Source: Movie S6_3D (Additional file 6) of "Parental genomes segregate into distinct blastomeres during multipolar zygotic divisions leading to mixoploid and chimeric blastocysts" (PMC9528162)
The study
The authors use in vitro-produced bovine embryos to study how the parental genomes are distributed to the daughter cells (blastomeres) at the first embryonic (zygotic) division. They combine single-cell genotyping of blastomeres with live imaging of dividing zygotes.

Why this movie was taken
It is one of several live recordings of single bovine zygotes, made to follow chromosomes and spindles directly. The zygote was fertilised in vitro and injected at the pronuclear stage with mRNAs for H2B-mCherry (magenta, chromatin) and EGFP-MAP4 (green, microtubules); no other treatment is described. Single panel, both colours merged, with channel labels at lower left. Stacks of about 100 µm (z-step about 1 µm) were taken every 10 min, for up to 12 h in total. The microscope was a light sheet or a spinning disk; the legend is ambiguous for this zygote. No clock or scale bar is visible in the first and last frames, and some frames in the file are repeats.

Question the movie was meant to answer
How do the chromosomes and microtubules behave before and during the zygotic division, and how are chromatin and cytoplasm shared among the resulting cells?

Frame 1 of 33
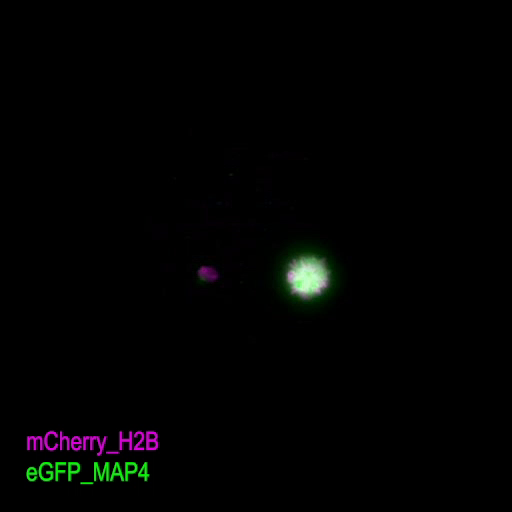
A bovine zygote is a single large cell holding two parental genomes. Normally the maternal and paternal pronuclei meet, their envelopes break down, and microtubules capture both chromosome sets. In cattle, other work shows that each parental set can first organise its own microtubule array, and the two then align into one bipolar spindle; when the pronuclei are far apart, two separate spindles can form 30–65 µm from each other [PMC8563290]. Anaphase should give each of two blastomeres one copy of both genomes, with cytokinesis cutting between them. Extra spindle poles or poorly joined parental spindles can disturb this. H2B-mCherry reports chromatin and EGFP-MAP4 reports microtubules, so the movie can show whether spindle geometry, chromosome segregation and cleavage agree.

This zygote has already entered mitosis. Its chromatin is no longer in smooth, round pronuclei: condensed chromosomes fill a disc overlapping a dense MAP4-rich mass, and short arms project all round its edge. That fits prometaphase or a metaphase plate seen nearly face-on, so the spindle poles would be hidden along the line of sight. The parental sets cannot be told apart. A smaller, compact H2B body lies well away with only a faint MAP4 spot on one flank. It could be a second chromatin set left outside the main spindle, which may be starting to gather microtubules, or polar-body chromatin. The cell boundary is not visible to settle this.

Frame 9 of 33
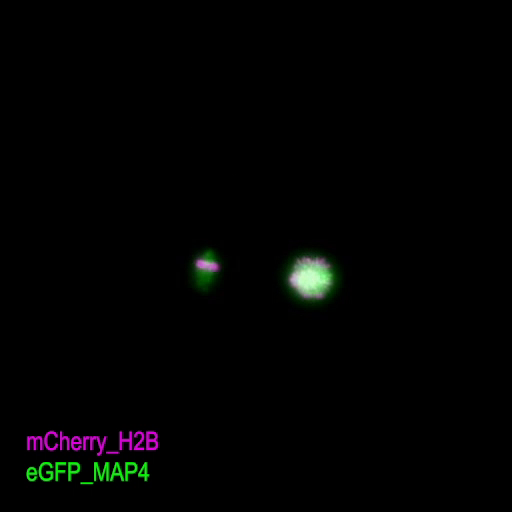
The small chromatin body is assembling a spindle of its own, so it now looks more like a second chromosome set than a polar body. MAP4 first appears on one flank of the compact H2B mass and changes little for a while. Over the last few frames it grows there and appears on the opposite side as the chromatin flattens into a metaphase-like plate. The result is a bipolar but lopsided spindle, with the larger half where microtubules began. In other bovine zygotes with distant pronuclei, two spindles likewise began around single centrosomes, stayed over 50 µm apart and later became bipolar [PMC8563290]. Its chromosomes are probably in mitotic zygotic cytoplasm, perhaps a parental genome that never joined the other, although neither its parental origin nor a cell boundary can be seen. A polar body entering division remains possible.

The large array barely changes: its MAP4 stays round and dense, and its chromosomes keep filling a disc of nearly constant size with arms fringing the edge. That fits a face-on plate held in late prometaphase or metaphase while the small set builds its spindle, so the two sets are out of step in spindle assembly; abnormal poles hidden by this view are not excluded. Neither chromosome set shows anaphase.

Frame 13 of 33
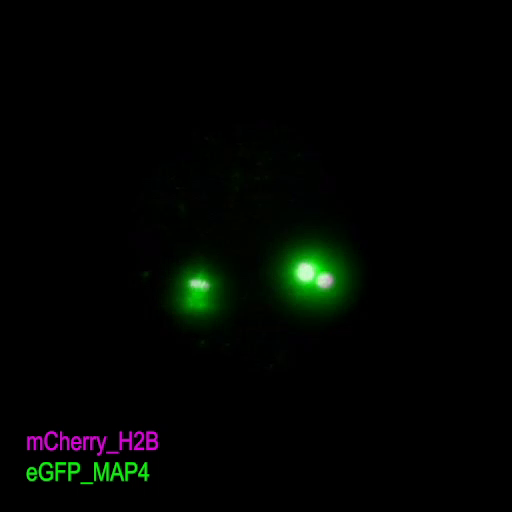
The large spindle has now entered anaphase. Its disc of chromosomes is abruptly replaced by two joined masses, which then lie as two compact, separate ones about 9 µm apart (taking the zygote as 120 µm across), so the spindle was working and the earlier disc was probably its plate seen nearly end-on. That tilt may also explain the short visible gap between the masses. One looks larger, but overlapping MAP4 and depth prevent any judgement of unequal segregation.

The small spindle has not visibly split its chromosomes. Its plate becomes shorter and lumpier while MAP4 extends on the longer side and becomes relatively faint on the other, leaving chromatin near one end. The chromosomes may be late to separate, or may be moving together toward one pole; a split along the line of sight could be missed. A faint cytoplasmic outline now seems to enclose both spindles, favouring a shared cytoplasm over a polar body. The broader MAP4 haze could be astral microtubules or brighter display scaling. No cleavage furrow is visible.

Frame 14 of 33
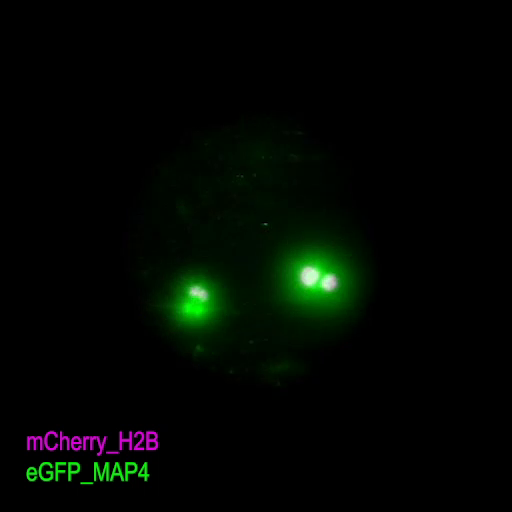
The small spindle is changing shape and appears to be leaving metaphase without a visible split of its chromosomes toward two poles. Its brightest MAP4 shifts off the plate into a dense band about 7 µm to one side, while the opposite half fades from view and the plate rounds up into two touching lobes. The lobes lie across the spindle axis, so they look more like a clumping plate than sister sets pulled apart along it. This resembles the microtubule bundling that accompanies mitotic exit in other cells, so the small chromosome set may be staying together as one mass. A late or tilted anaphase is still possible, but no chromatin is detectable within or beyond the band.

The large spindle's two chromatin masses stay compact and move no farther apart in this view. That is at most a pause, since separation in depth would be hidden. Because both spindles change at nearly the same time, they probably respond to the same cell-cycle state, which fits a shared cytoplasm. The faint cell outline remains rounded, with no clear furrow yet.

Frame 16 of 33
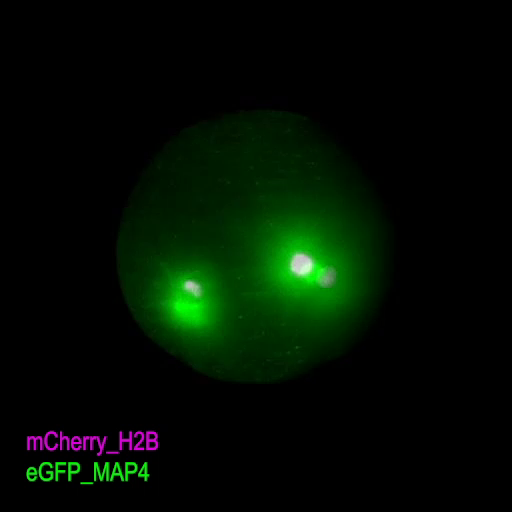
The large spindle is moving from anaphase toward telophase. Its two chromatin masses lie farther apart than before, from about 9 to 13 µm, so anaphase movement is continuing. MAP4 is concentrated in the gap between them, as expected of a central spindle, where bundled microtubules help keep the sister sets apart and position the furrow. Both masses look rounder and slightly broader, perhaps with decondensation beginning. The fainter one may simply lie deeper, so its dimness is not evidence of less DNA.

The small chromosome set still shows no partner on the far side of its microtubules. Its two lobes stay joined while the MAP4 band widens and the chromatin shifts slightly away from it. This favours the set moving together to one side, although a depth-hidden sister remains possible.

A continuous cytoplasmic outline now clearly encloses both spindles, strengthening the shared-cytoplasm reading. Its lower edge is slightly indented on both sides, possibly early cortical contraction, but no furrow cuts inward. The brighter haze could be growing asters or display scaling.

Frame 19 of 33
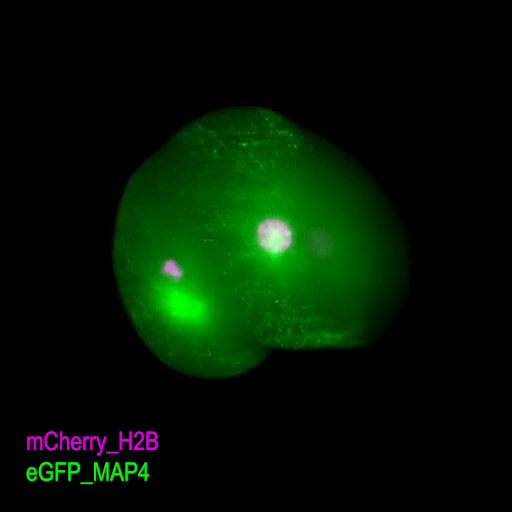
The zygote is now in telophase and has begun cytokinesis. A deep cleft appears within one interval and cuts inward from the lower cortex, directly facing the brighter of the large spindle's two chromatin masses, while shallower bends in the opposite cortex suggest additional contraction sites. In this flat view the large spindle's midplane and the midplane between the two spindles both meet the cortex near the cleft, so it is not yet clear which one it follows. This could be the start of division into more than two cells; another bovine zygote with distant spindles also furrowed at several sites [PMC8563290]. No partition is complete and the furrow's path in depth is hidden.

The large spindle's sister sets are re-forming nuclei. The brighter one swells into a round, mottled body as its chromatin decondenses, and the two move to about 20 µm apart while the MAP4 bridge between them thins and then disappears from view. MAP4 spreads around the brighter nucleus, probably as an interphase aster. Its dim sister probably lies deeper.

The small chromosome set remains compact and bilobed, now about 16 µm from its dense MAP4 mass, with still no sister beyond it. It is probably being inherited undivided, and its chromatin is lagging in decondensation. The cleft may place it in a different blastomere from the brighter nucleus.

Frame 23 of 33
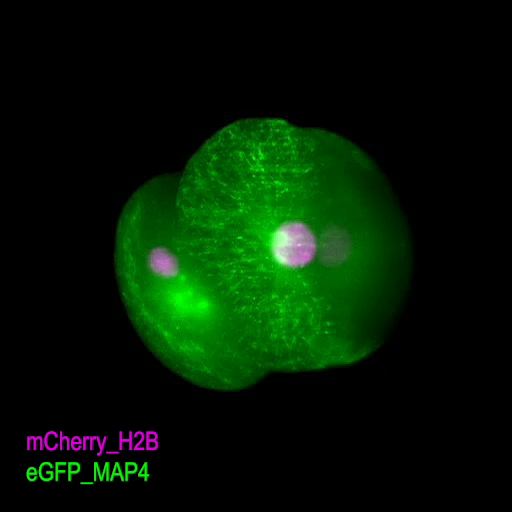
The zygote is completing an abnormal cleavage, with each chromatin mass entering interphase. A new cleft opens quickly in the upper cortex opposite the lower one, then changes little, setting off a lobe that holds the small chromosome set. A shallower notch persists above the large spindle's two daughter nuclei. This fits three blastomeres forming, but the boundary between those nuclei is unclear, so they could still share one cell.

The small set swells and its two lobes merge into one smooth, oval nucleus, with no sister appearing. This strengthens the view that it was inherited undivided and shows that its decondensation was delayed, not blocked. Its MAP4 mass fades into an uneven patch, probably dismantled spindle.

The large spindle's nuclei also enlarge, probably by importing protein as their chromatin decondenses. MAP4-labelled fibres spread through the cytoplasm around the brighter nucleus, with a dense focus on the side facing the small nucleus, probably an interphase microtubule-organising site.

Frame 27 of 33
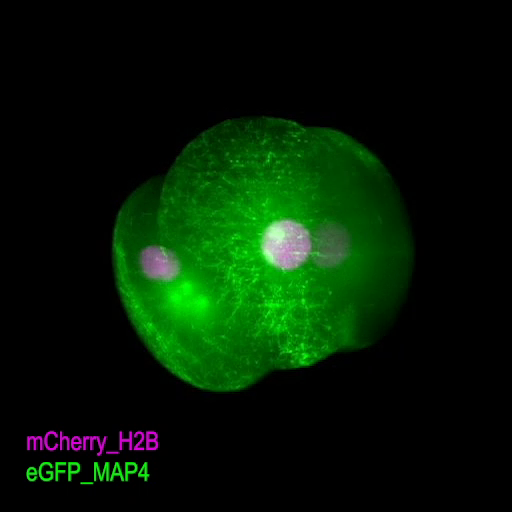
The embryo is now in interphase, and its cortex increasingly supports three blastomeres. A second notch develops in the lower cortex, roughly opposite the one above the large spindle's two nuclei, so a boundary probably runs between them, although it cannot be traced through the depth. The middle lobe also bulges further over the lobe holding the small nucleus, as if rounding up and pressing against its neighbour.

All three nuclei keep enlarging gradually. The small one gains the most relative to its size, and its H2B signal looks paler and more even, as expected when the same chromatin spreads through a larger volume. It remains single, consistent with undivided inheritance.

Around the brighter nucleus, MAP4 resolves into longer, crossing fibres reaching the lower cortex, probably a maturing interphase network. The MAP4 patch beside the small nucleus persists with several bright foci, so my earlier reading of a dismantled spindle is less certain: it could be a stable remnant or a microtubule-organising site.

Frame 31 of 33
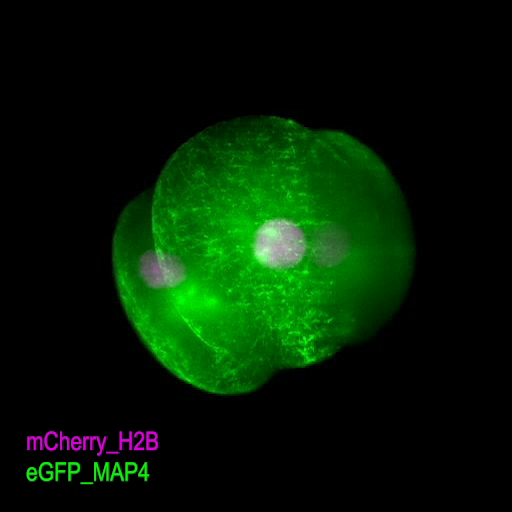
The middle blastomere is spreading further over the one holding the small nucleus, and their boundary is becoming traceable. Its rim advances across part of the small nucleus, and a thin MAP4-rich line appears beyond the MAP4 patch and sharpens, curving toward the lower cleft. Together they form a nearly continuous arc, probably a cell edge lined by cortical microtubules, although a lone microtubule bundle could explain the lower part. This strengthens the view that the small nucleus has its own blastomere. Its apparent crossing of the arc is probably overlap in depth.

The MAP4 patch dims slightly but persists beside this arc, so it could also be a spindle or midzone remnant trapped near the division site.

The small nucleus enlarges and pales further, still single. Around the brighter nucleus, MAP4 fibres become shorter and less radial, with a dense cluster remaining near the lower cortex, probably as the post-mitotic aster gives way to a dispersed interphase network. The boundary between the large spindle's two nuclei remains inferred from cortical notches.

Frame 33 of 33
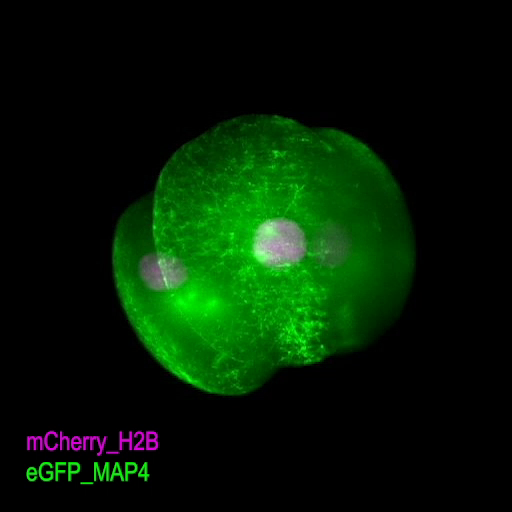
The embryo ends the movie in interphase, probably as three blastomeres with one visible nucleus each, while microtubules and cell edges keep remodelling. The middle blastomere's rim sharpens into a MAP4-lined edge across the small nucleus, but the thin line below the MAP4 patch nearly fades. That weakens my earlier reading of one stable arc: the lower part may have been a passing bundle, or the edge may have tilted or lost its microtubules.

Near the lower cortex, MAP4 fibres gather into a denser cluster that stops abruptly facing the blastomere with the dim nucleus. This suggests a boundary leading to the lower notch, though signal lost with depth could mimic it. The middle blastomere's upper cortex also flattens slightly, so its surface is still adjusting.

The small nucleus stays single beside its persistent MAP4 patch. Overall, one chromatin set split between two nuclei while another was apparently inherited whole; whether these were separate parental genomes requires genotyping.

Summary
In a bovine zygote, microtubules should gather both parental genomes into one bipolar spindle, and cytokinesis should then cut between the separated sister sets. This zygote instead built two spindles in what appears to be shared cytoplasm. Ten of the 33 frames repeat the one before, leaving 23 time points; times below count only these, at 10 min each.

At the start, a large MAP4-rich array already held a disc of condensed chromosomes, while a small, compact H2B mass about 45 µm away (taking the zygote as 120 µm across) had almost no microtubules. By frame 9 (about 50 min) the small mass had a lopsided bipolar spindle. The large spindle's chromosomes began to part between frames 10 and 11 (60–70 min) and were separate by frame 13 (80 min); the small set showed no visible split and moved as one mass away from its microtubules.

A deep cleft appeared at frame 17 (1.8 h), and by frame 19 (2 h) the large set's daughters were re-forming nuclei. By frames 23–27 (2.5–3 h) three nuclei were enlarging in probably three blastomeres. They remained in interphase to frame 33 (3.7 h), while edges and microtubule networks remodelled.

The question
The movie answers partly. Before division, chromatin lay in two unequal sets far apart (frame 1), each with its own spindle by frames 9–13. The large set segregated into two nuclei (frames 11–19), while the small set was apparently inherited whole as one nucleus (frames 14–33). Cytoplasm was probably shared among three blastomeres with one visible nucleus each (frames 23–33). The small nucleus's blastomere is the better supported; the boundary between the large set's nuclei is inferred from notches. The movie starts after mitotic entry, so pronuclear behaviour is missing. Parental origin, DNA content and a depth-hidden sister set remain unresolved, and a polar-body origin is not fully excluded.

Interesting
1. The small set formed a bipolar spindle yet apparently never split. Distant spindles in other bovine zygotes can segregate their chromosomes [PMC8563290], so distance alone may not explain it. One half-spindle was weak, so attachment may have failed, or its DNA may not have replicated; its plate was only a little over half as wide as the large disc. Moderately sure. Label kinetochores and centrosomes, measure replication before mitosis, and sequence the resulting blastomere for copy number and parental origin.

2. The deepest early cleft (frames 17–19) faced the brighter nucleus, close to where both the large spindle's midplane and the midplane between the two spindles meet the cortex. It later bordered the small nucleus's blastomere, where no sister chromosomes had visibly separated. Neighbouring asters may induce such a furrow, as in classic sand-dollar egg experiments [PMC6784142], or one furrow from the large spindle may have branched. Sure of the location, unsure of the mechanism. Image active RhoA and midzone proteins with a membrane marker in 3D, and locally disrupt one aster.

3. A MAP4 patch persisted beside the small nucleus from mitotic exit to the end (frames 19–33), dimming at first and then showing several bright foci. It could be a spindle remnant, a trapped midzone or a microtubule-organising site. Sure that it persists, unsure what it is. Stain for γ-tubulin, centrin and PRC1, and track EB3 comets or regrowth after cold treatment.

